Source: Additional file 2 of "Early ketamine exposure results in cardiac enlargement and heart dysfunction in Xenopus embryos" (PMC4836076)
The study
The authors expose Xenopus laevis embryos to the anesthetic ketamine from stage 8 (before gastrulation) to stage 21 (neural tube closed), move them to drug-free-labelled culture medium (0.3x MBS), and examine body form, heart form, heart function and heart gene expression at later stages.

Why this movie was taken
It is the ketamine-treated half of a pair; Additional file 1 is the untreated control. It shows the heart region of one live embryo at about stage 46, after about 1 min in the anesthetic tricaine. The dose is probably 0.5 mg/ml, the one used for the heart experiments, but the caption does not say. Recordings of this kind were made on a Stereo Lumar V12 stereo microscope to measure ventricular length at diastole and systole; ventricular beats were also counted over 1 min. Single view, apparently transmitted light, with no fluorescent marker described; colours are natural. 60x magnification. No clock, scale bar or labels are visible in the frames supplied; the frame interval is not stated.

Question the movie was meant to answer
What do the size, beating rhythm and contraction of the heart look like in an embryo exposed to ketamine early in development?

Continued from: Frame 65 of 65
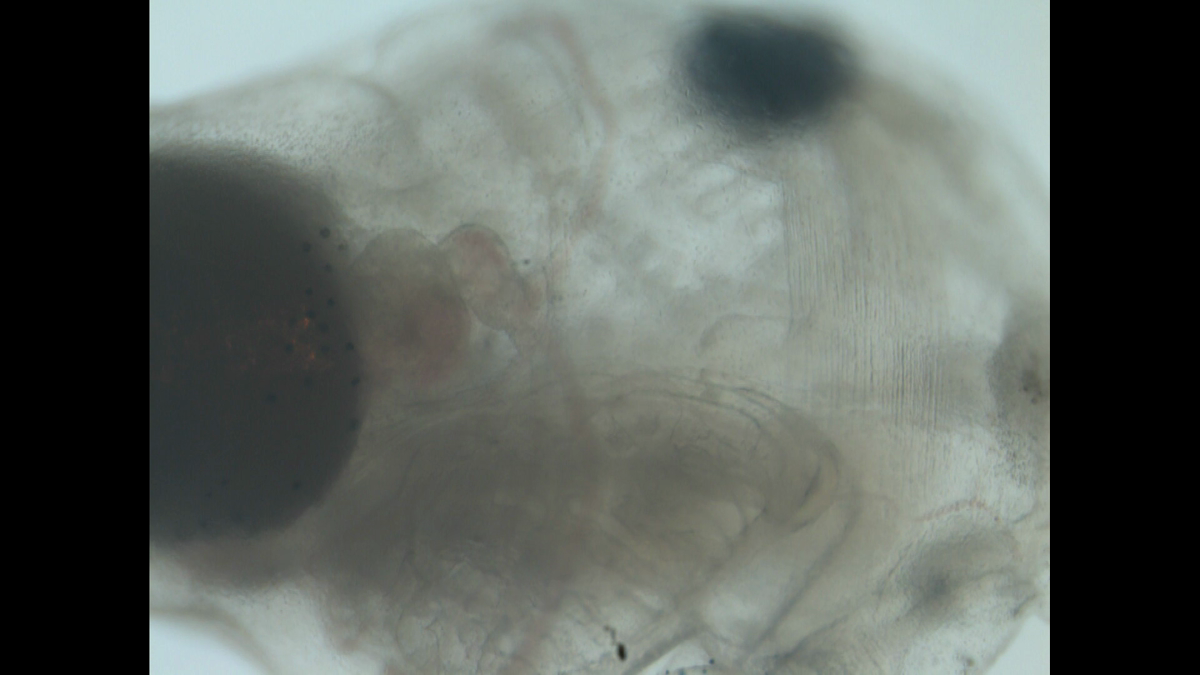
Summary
The tadpole heart works as pumps in series. Pacemaker-driven contraction of the ventricle pushes blood into the outflow tract, which leads toward the aortic arches. Haemoglobin makes this transfer visible as a wave of redness that recurs each beat: first next to the abdomen and in the lobe beside the outflow bulb, then in the headward ventricle, then in the bulb.

The heart made eight ejections in 65 frames, about seven and a half cycles. Outflow filling began near frames 5, 14, 22, 30, 39, 47, 55 and 64, on average 8.5 frames apart and varying by less than one frame, with one filling per visible ventricular contraction. The bulb stayed full for several frames, then cleared and narrowed while the ventricle refilled, for example at frames 26–27, 45, 53–54 and 61–62. The distal limb reddened only faintly, usually as the next ejection began, so delivery to the arches is likely but not traced. The ventricle kept blood after every ejection and its outline moved little. Neither rhythm nor filling visibly deteriorated. Valves were not resolved, and an atrium could not be told with certainty from the filling side of the ventricle.

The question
The movie answers partly. After early ketamine exposure this embryo has a heart with a distinct ventricle and outflow tract, beating regularly and with one-to-one coupling (compare frames 17, 33, 50 and 58, with filled outflow, against frames 1, 45 and 54, with it nearly clear). Contraction moves blood, but ventricular shortening looks small and emptying incomplete.

The paired control shows the same order of ventricle and then outflow. Its beats come 6.45 frames apart; if both movies share a frame interval, which is not stated, the treated heart beats at about three-quarters of the control rate. At equal magnification the treated ventricle's headward margin moves roughly half to two-thirds as far per beat as the control's, and the outflow wall moves somewhat less. These differences point toward a slower and weaker beat, but they come from one embryo each, viewed at slightly different angles, and depth of tricaine could contribute. The abdomen hides part of each ventricle, so size cannot be compared safely. The movie supports preserved rhythm over eight beats, not normal function, and does not by itself prove a ketamine effect.

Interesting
1. The lobe beside the bulb looks pale when the bulb is full but reddens as the bulb clears (frames 19, 36, 45, 61) and loses blood just before the bulb refills (frames 21, 38, 46, 63). It may be an overlapping atrium emptying into the ventricle, or the base of the ventricle squeezed first. I am confident of the timing and unsure of the identity. Optical sectioning with an atrial or myocardial reporter, in treated and control hearts, would test this.

2. The outflow bulb holds blood for several frames. Its middle and distal parts pale before the proximal dome, and the dome pales before its wall draws in (frames 9, 34, 60). Slow wall contraction, recoil or drainage past a valve could give this order. I am moderately confident in the sequence and less so in the mechanism. Calcium imaging alongside high-speed wall tracking would separate active from passive motion.

3. One branch of a fine reddish vessel near the front of the head, on the side away from the dark eye, is visible early, broken up around frames 17 to 45, and continuous from about frame 49–53 onward. Red cells may enter it intermittently. The head barely moves and focus is steady, but the reappearance coincides with a whole-image encoding change, so confidence is low. Fast imaging of labelled red cells, in treated and control embryos, would test it.

